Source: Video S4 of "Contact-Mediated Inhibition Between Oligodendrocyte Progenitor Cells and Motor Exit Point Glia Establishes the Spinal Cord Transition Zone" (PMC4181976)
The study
The authors use live imaging of transgenic zebrafish embryos to ask where the glia along spinal motor roots come from, and how central and peripheral glia are arranged at the motor exit point (MEP), where motor axons leave the spinal cord.

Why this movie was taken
It follows one labelled population in an unperturbed Tg(olig2:dsred) embryo. olig2 regulatory sequences drive DsRed in pMN precursors of the ventral spinal cord and their descendants, including motor neurons, whose axons are also labelled, and oligodendrocyte progenitor cells. DsRed is shown in grey. Lateral view by spinning disc confocal; the paper's lateral images have dorsal up and anterior left. Both panels show the same recording: left plain, right with the authors' coloured dots on cells they followed. Excerpt of a 24 h time-lapse, described in the text as 48 to 72 h postfertilization. The printed clock (read as h:min) runs from 00:00 to 15:10 over 92 frames, about 10 min per frame; the caption says 15 min. No scale bar is visible.

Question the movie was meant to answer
What do olig2-labelled cells do in and around the spinal cord, the MEP and the motor roots over this period?

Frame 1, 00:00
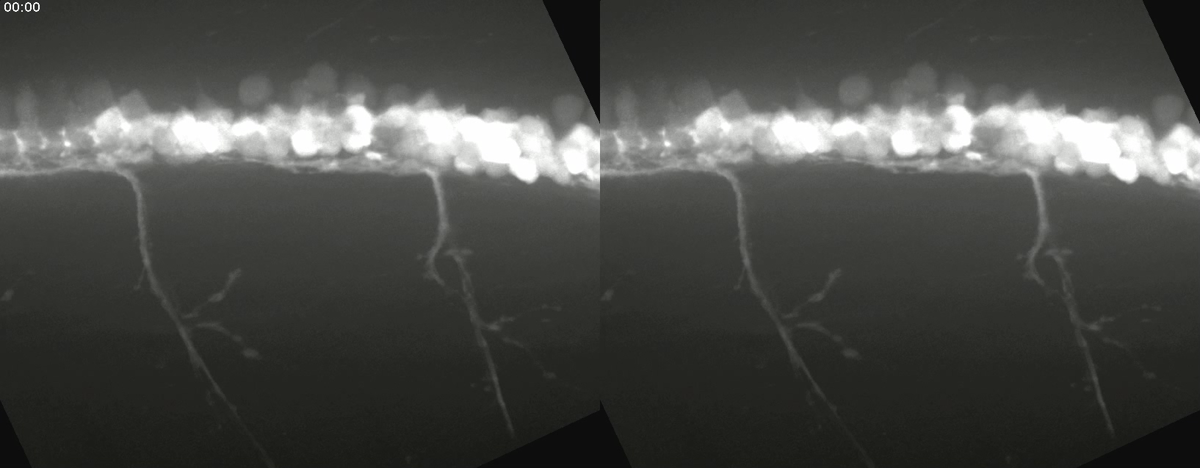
The ventral spinal cord is packed with olig2 descendants. In zebrafish, the pMN domain first makes motor neurons, then oligodendrocyte progenitor cells (OPCs), which leave their birthplace, spread by extending and retracting processes, and later myelinate central axons. Motor axons gather at one exit point per hemisegment and run out to the muscle. The exit point is therefore an open channel in the cord's edge: axons must cross it, yet central and peripheral glia normally end up on opposite sides. The recording asks whether olig2 cells respect that border when nothing has been disturbed.

At the start, rounded DsRed-positive somata form a dense ventral band, so bright that motor neurons, precursors and OPCs cannot be told apart within it. A few dimmer cells lie just dorsal to the band; they could be early OPCs or other pMN descendants. Labelled fibres run lengthwise along the cord's ventral edge, and two motor roots leave it, already reaching far ventrally and carrying side branches, so these axon paths are established. One small, bright, elongated profile lies between the somata and the fibre tract near the posterior exit point, possibly an OPC or a process. Neither root carries an obvious labelled cell body, so the DsRed there is probably axonal.

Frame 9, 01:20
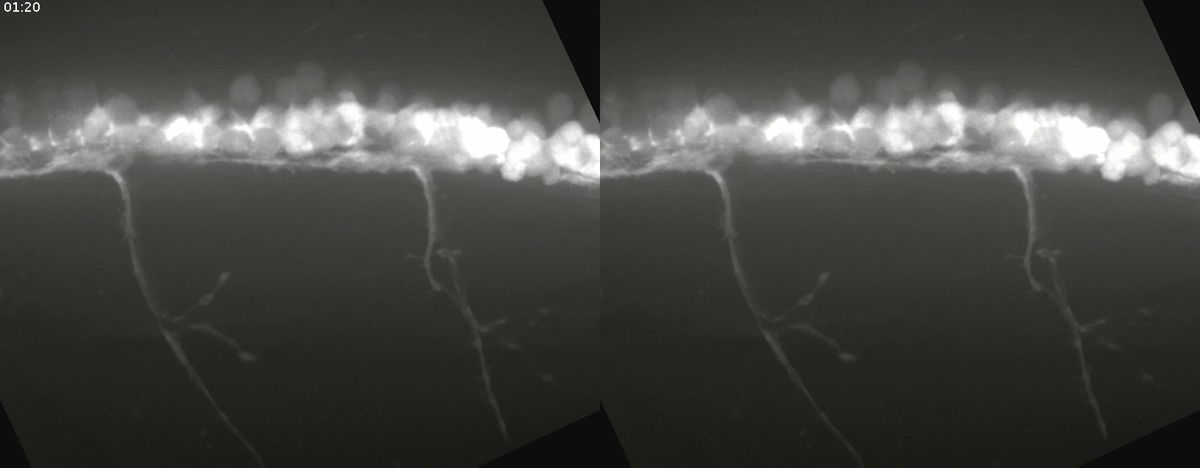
Some olig2 descendants are already remodelling their shape while most of the population stays put. In the band between the two exit points, one bright, flattened cell lies wedged among rounded somata. By about 00:30 it has an angular extension, and by 01:10 to 01:20 it is narrower, with several fine arms passing between its neighbours. Process turnover within tens of minutes is typical of OPCs, which probe their surroundings before and during migration, so this is probably an OPC; DsRed alone cannot prove it. The rounded neighbours largely keep their arrangement, as settled motor neurons would.

The compact profile near the posterior exit point has become more diffuse along the fibre tract, perhaps because a cell or process there is also changing shape. A fine twig on the anterior root shortens early, while the main axon paths persist. No labelled soma has visibly crossed either exit point; the common shift of cord and roots is drift or growth, not migration.

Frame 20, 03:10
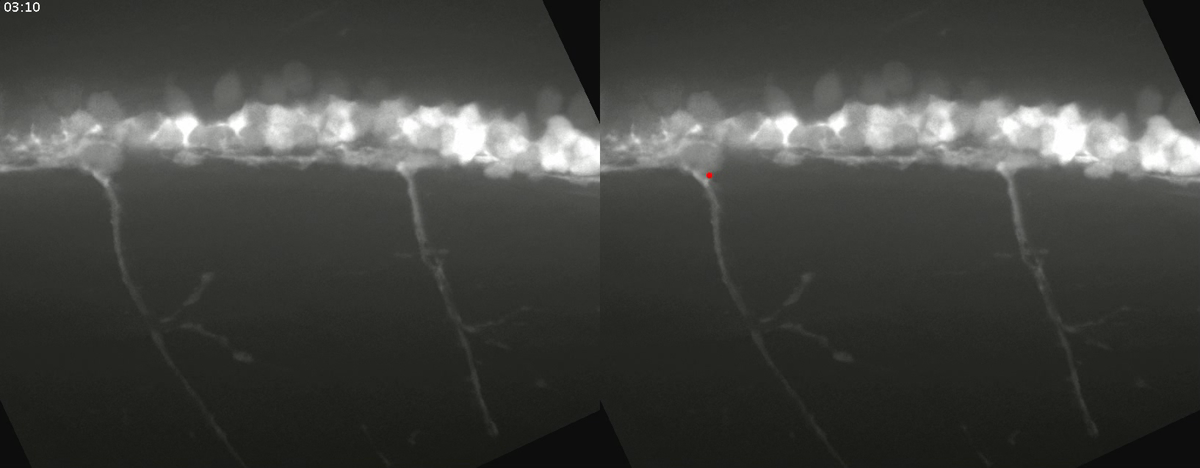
The anterior exit point now holds DsRed-labelled material that is probably more than axons. From about 02:20 a dim, soma-like profile lies just inside the cord there, and by 03:10 the top of the root has widened into a brighter wedge, where the authors place their first dot. This could be an olig2 descendant probing the border with a process, as OPCs do elsewhere, or starting to enter the root. I cannot separate it from the axons or see a whole soma outside.

In the posterior root, a bowed axon bundle straightens and closes up against its partner, mostly between 01:20 and 02:20. Adhesion between axons or tension from growing tissue could pull it in; DsRed does not show which.

Within the cord, process remodelling spreads: a bright mass between the exit points becomes star-shaped with a ventral arm to the fibre tract, and a cell behind the posterior root sends out a pointed process. Both are probably OPCs.

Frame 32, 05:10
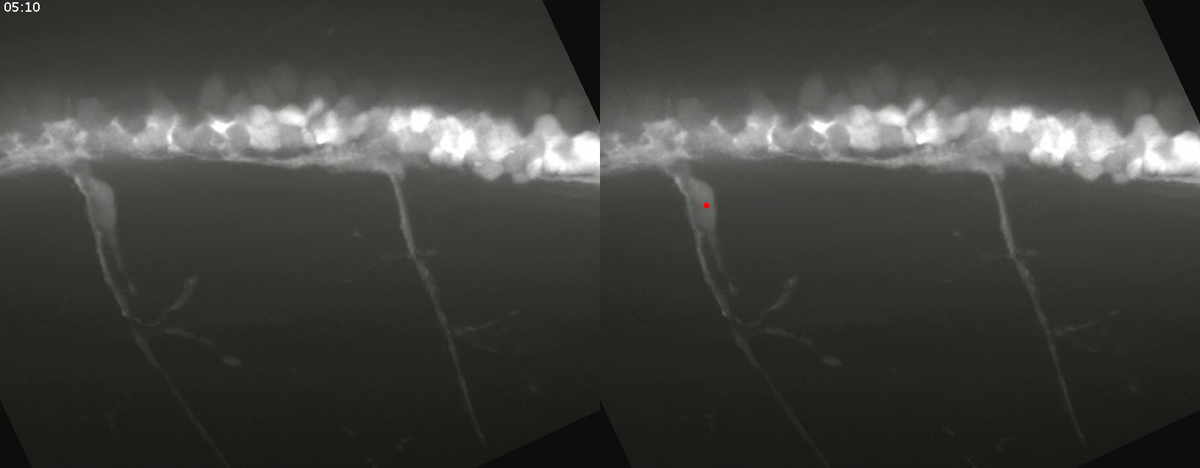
An olig2 descendant leaves the spinal cord at the anterior exit point, so in this unperturbed embryo the border lets at least one labelled cell through. This resolves the earlier doubt: the wedge at 03:10 was probably the front of a whole cell, not just a probing process. It bulges beyond the cord by 04:10 while the dim profile inside fades, and by 04:30 its soma lies outside against the axons. By 05:10 the soma is longer and a fine ventral process runs beside the root, as in a cell migrating along an axon bundle.

Its DsRed indicates pMN ancestry, and since DsRed is long-lived, olig2 itself may already be off. A stray OPC or a CNS-derived root glial cell would both fit; a misplaced motor neuron is less likely but not excluded.

The posterior root still carries no obvious soma, so exit is not synchronous. Within the cord, probable OPCs keep remodelling their processes.

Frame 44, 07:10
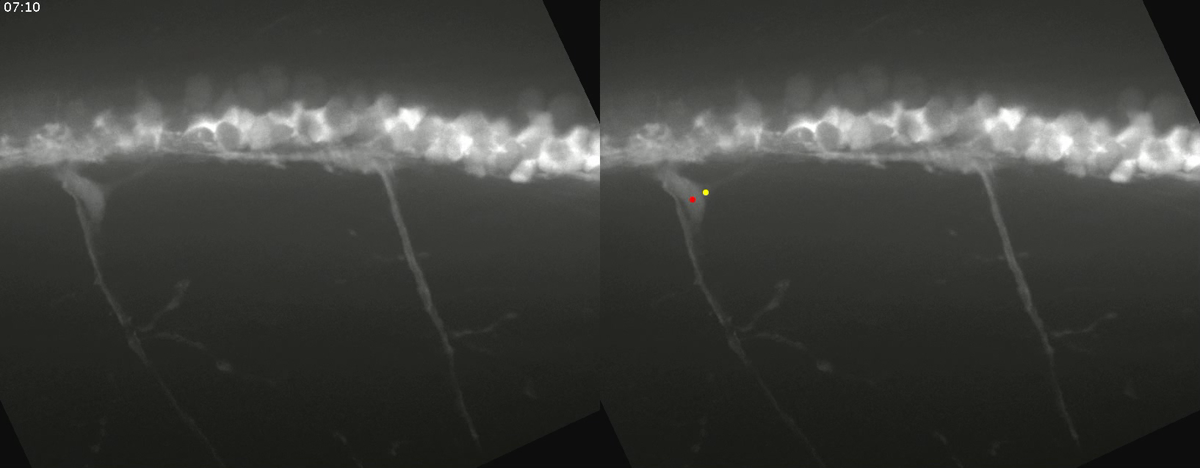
The olig2 descendant outside the anterior exit point divides, so it is a cycling progenitor rather than a misplaced motor neuron, which would be postmitotic. Its ventral process shortens by 05:30, and by 05:50 it has pulled in to a smooth, round soma beside the axons, the usual rounding for mitosis. At 06:10 two lobes lie along the root, and the authors now mark two cells. Chromosomes are unlabelled, so division is inferred from this sequence.

The daughters spread again within about 20 to 40 minutes. By 07:10 they form an angular wedge against the root, with their border hard to see, and a faint process reaches posteriorly toward the cord's edge. They remain near the exit point, so the earlier ventral process did not lead to sustained migration down the nerve. Local division could build a small glial population there from one emigrant; OPC identity remains possible.

Within the cord, a probable OPC curves around a dim neighbouring soma. The posterior root still has no obvious soma.

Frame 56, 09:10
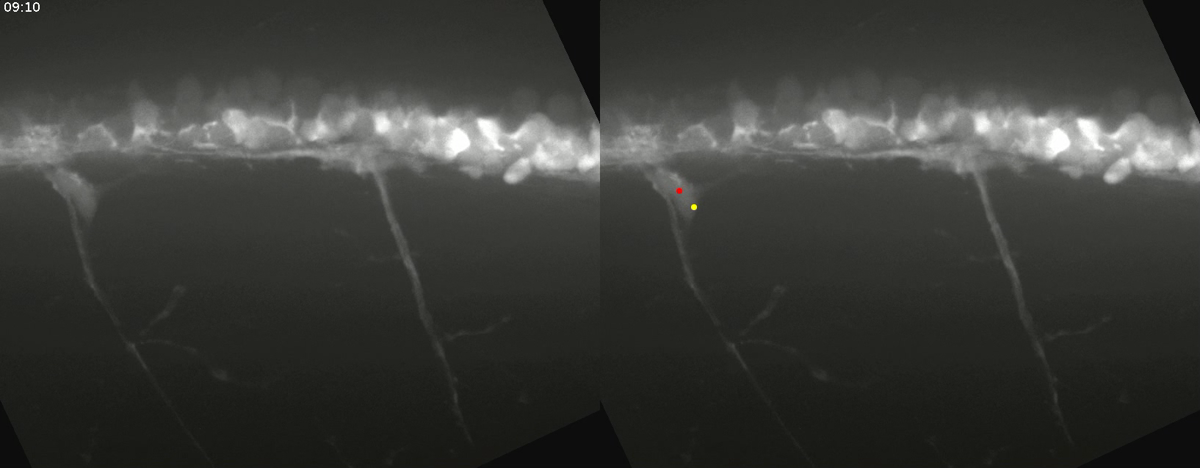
The two probable daughters settle at the anterior exit point instead of dispersing along the nerve, and something brighter joins them there. For two hours they keep a shared wedge against the axons just outside the cord. At 08:10 a notch briefly parts an upper from a lower lobe, as two cells would, though the border is otherwise too faint to follow; by 08:50 the authors mark one cell nearer the cord and the other more ventrally. The thin process from the wedge's posterior corner toward the cord's edge persists, so these cells may still be sampling their surroundings. Staying put after division fits glia taking up residence better than OPCs in transit.

From 07:40 a narrow strand, up to about twice as bright as the daughters, lies along the side of the wedge facing the cord. It is probably a process of another olig2 cell, because root glia carry far less olig2 reporter than OPCs (PMC7886336), and OPCs are known to send processes out to touch them (PMC6190867). A neurite, or part of a daughter, is not excluded.

Inside the cord, a probable OPC midway between the roots raises a slender dorsal process from about 08:30, while the posterior root still carries no obvious soma.

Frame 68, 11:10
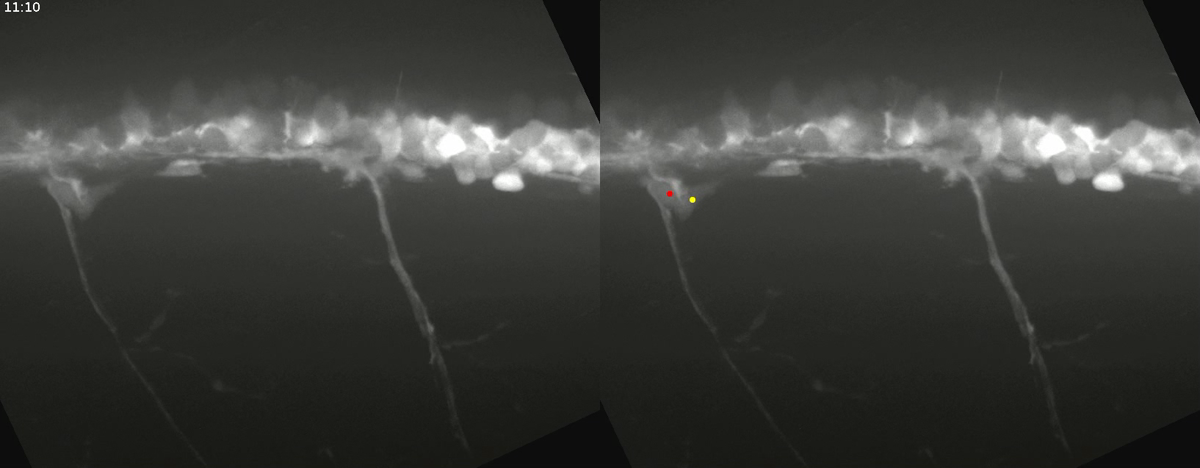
The two olig2-derived daughters at the anterior exit point take on distinct shapes while staying resident, under a growing brighter cover. The bright strand on the side facing the cord thickens by 09:30 and then curves over a dim, rounded soma on the axons. By 11:10 a second, angular dim profile beside it sends a broader process posteriorly toward the cord's edge. This supports two cells, probably contacted by a process from a third, which may be an OPC.

Between the roots, a thin branched process lies just beneath the longitudinal fibres, and at 10:30 a flattened soma appears at that spot within one frame. With no path through an exit point, a cell has probably moved its body ventrally along its own process, though a change of focus could contribute.

At the posterior exit point a twig reaches out of the cord on the anterior side at 09:50 to 10:00, pulls back, and extends again at 10:40 to 10:50: probably an OPC sampling the periphery before any soma is visible on this root. Within the cord a fine dorsal process rises above that exit point by 11:10.

Further out, a bright swelling moves down the posterior root from about 10:30, reaches the side branch by 10:50 and puts out a spur beyond it at 11:10, as the tip of a late axon following older ones would.

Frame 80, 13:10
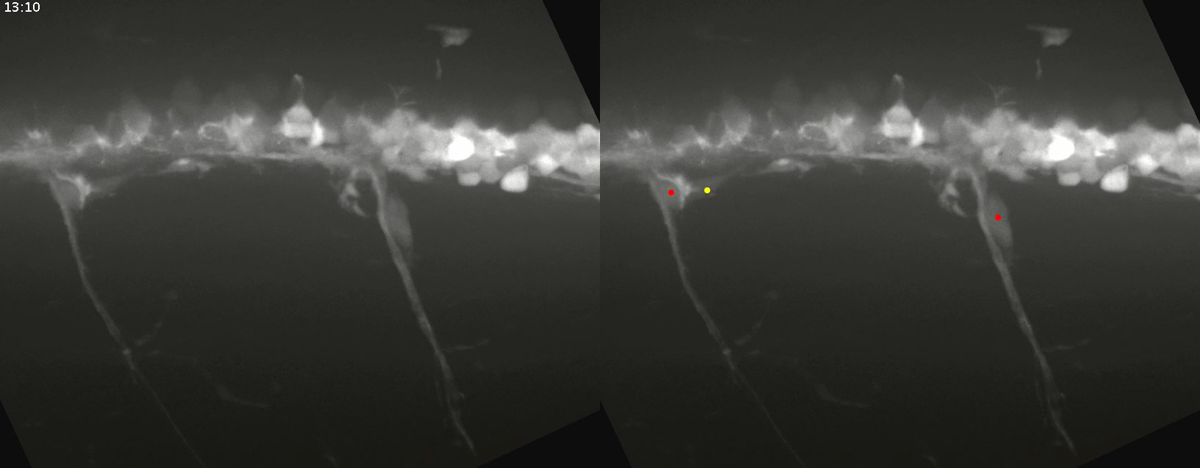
A second olig2 descendant crosses the cord border, now at the posterior exit point, so exit is not peculiar to one root. A faint sleeve appears along the axons by 11:50, probably its leading process. The root's top bulges from 12:00 to 12:20, and by 12:50 to 13:10 a dim, spindle-shaped soma lies outside the cord against the axons. The order, process first and soma after, resembles the anterior exit. On the root's anterior side, where twigs came and went before this exit, a branched tuft grows from 11:50 to 12:50. It is joined to the cord and brighter than the emigrant, so it is more likely an OPC process than the emigrant's own.

Further out, the new axon tip forks and runs alongside the older axons at 11:30 to 12:00.

Inside the cord, a cell behind the posterior root goes the opposite way. It raises a thin dorsal process, its soma follows by 12:30, and at 12:40 it has jumped far dorsally, reaching its highest level by 13:00: typical OPC migration. A probable OPC midway between the roots rounds up and looks split at 13:10, perhaps dividing.

At the anterior exit point one daughter stays on the axons while the other draws out into a dim band toward the cord's edge. The bright cover beside them sprouts short branches.

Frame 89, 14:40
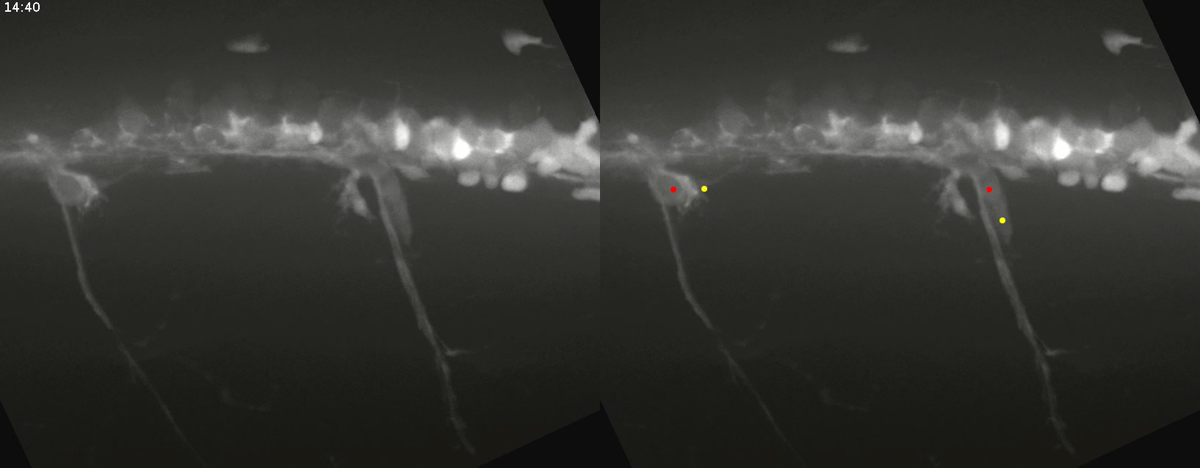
The second emigrant, at the posterior exit point, also divides, so leaving the cord and then proliferating beside it is repeated at both roots. Its spindle-shaped soma still lies along the axons at 13:40. By 14:00 it has drawn up toward the exit point and become round, and it stays so through 14:20. From 14:30 the authors mark two cells, first in an angular profile and at 14:40 in a long, slim one. Their border is faint, so division is again inferred from rounding and respreading, about as long after exit as in the first cell. The neighbouring tuft hardly spreads but becomes denser.

At the anterior root, the dim band of the second daughter fades by 13:50 and I can no longer resolve that cell; the authors' mark moves to the tip of the bright cover, which sends a fine process down beside the axons. The daughter may have pulled back, or lie behind the cover or out of focus.

Inside the cord, the split cell midway between the roots separates. One part elongates dorsally at 13:20, detaches by about 13:50 and is far dorsal at 14:00, while the other stays ventral. This fits OPC division followed by migration of one daughter, though two overlapping cells could look similar. Another flat profile appears far dorsally nearer the anterior root at 13:20, with no ascent seen, and fades by about 14:20.

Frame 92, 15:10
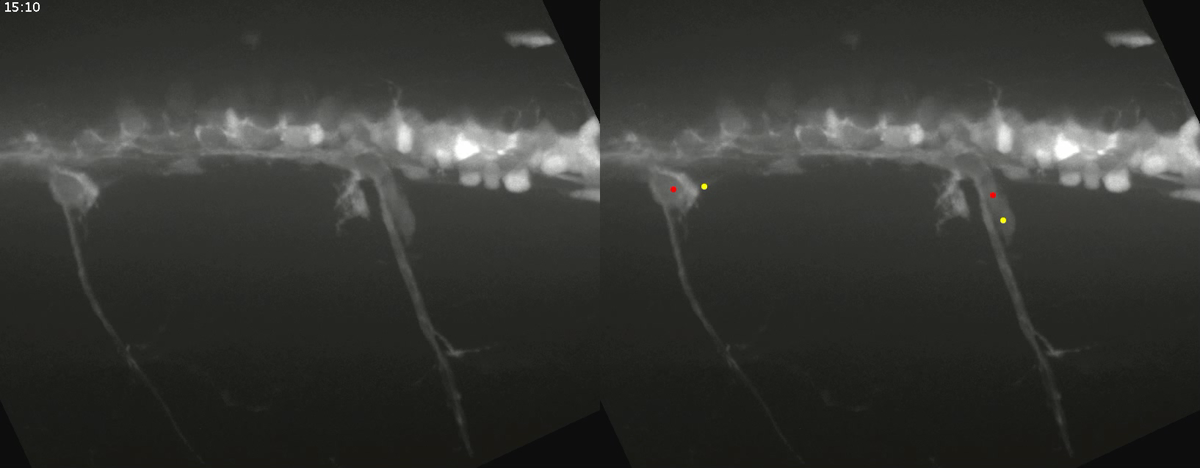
The olig2-derived pair at the posterior exit point stays on the axons after its probable division. The long, slim profile becomes slightly shorter and fuller, with a blunter ventral end, and the authors' two marks sit a little closer together. Respreading after mitosis would fit; I still cannot see a clear border between the daughters. At the anterior root, about nine hours after division, one dim soma is still plain against the axons; the other mark lies at the edge of the bright cover, where no second soma can be made out.

The tuft beside the posterior root lengthens ventrally again, with fine tips. At this root's side branch, a thin link that formed earlier becomes a solid bright arm, as if more axons or axoplasm were entering the branch.

Inside the cord, probable OPCs remain motile. The dorsal process above the posterior root thickens at its base, and fine looping processes rise behind it. The far-dorsal cell between the roots fades abruptly by 14:50, probably by leaving the focal plane, since no debris suggests death.

Across the movie, olig2 descendants leave at both exit points, divide locally and stay, while others disperse within the cord. This favours a CNS-derived resident glial population on the roots over OPCs straying down the nerve, but DsRed alone cannot settle their identity.

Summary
The pMN domain makes motor neurons, then glial progenitors, and motor axons pass through openings in the cord's edge that migrating cells could also use. Here most olig2 descendants stay in the ventral cord. Some, probably OPCs, extend and retract fine processes from 00:30, and two are seen to jump far dorsally, at 12:40 and 14:00.

At the anterior exit point, labelled material thickens the top of the root by 03:10, and a soma lies outside the cord by 04:30. That cell rounds at 05:50 and is two-lobed at 06:10, so it probably divided. One dim daughter is plain beside the axons to the end; the other stretches posteriorly from about 11:50 and can no longer be resolved after 13:50, although the authors still mark it. A brighter strand, probably a process of another olig2 cell, covers the pair from 07:40.

The posterior root repeats this later. A process-like sleeve appears by 11:50, the soma is outside by 13:10, the cell is round from 14:00, and the authors mark two cells from 14:30. Both established axon paths persist, and a probable new axon tip runs down the posterior one from 10:30 to 12:00. If the caption's 15 min interval is right, all elapsed times are 1.5-fold longer; 92 frames would then span about 23 h, close to the stated 24 h.

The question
The movie answers the question clearly for behaviour and only partly for identity. Some olig2 descendants leave the cord at the motor exit points, probably divide just outside, and settle on the proximal root, while others remodel or migrate within the cord. For the anterior root, the evidence is 03:10 to 04:30 (exit), 05:50 to 06:10 (division), and 09:10 and 15:10 (residence, at least of one daughter). For the posterior root, it is 11:50 to 13:10 (exit) and 14:00 to 14:30 (division), with little time left to judge residence. Residence favours root glia of CNS origin over wandering OPCs. In other work, motor exit point glia leave as a single olig2-positive cell per hemisegment and then divide, with far weaker olig2 reporter than OPCs (PMC7886336), while OPC bodies normally stay inside (PMC6190867); the dim emigrants here fit. DsRed cannot confirm this, nor show whether the cells myelinate or restrain OPCs.

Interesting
1. Both emigrants round up soon after their somata clear the cord, roughly 1 to 1.5 h on the printed clock. Leaving the cord, or touching root axons, might promote mitosis; equally, both may have left at a similar cell-cycle stage. Division after exit is known (PMC6190867), but its trigger cannot be judged from two cells. A cell-cycle reporter and blocking division before exit could separate these.

2. The posterior exit follows the anterior one by eight to nine hours. This could reflect anterior-to-posterior maturation or chance recruitment at each root. The delay is clear, its cause is not. Exit times along many segments, or ablating an emigrant to see whether another replaces it, would test this.

3. A bright, branched structure joined to the cord lies beside the emigrants at both roots: the strand from 07:40 at the anterior one, and at the posterior one twigs from 09:50 that become a lasting tuft from 11:50. They resemble the OPC processes in the study's other movies. OPC processes are reported to retract at once on touching a root glial cell (PMC6190867), yet these persist for hours. Contact may be incomplete at their depth, repulsion may not yet be mature, or they may be neurites. Their growth and persistence are clear, their owner is not. An OPC-specific membrane marker and optical sections through the contact would decide.

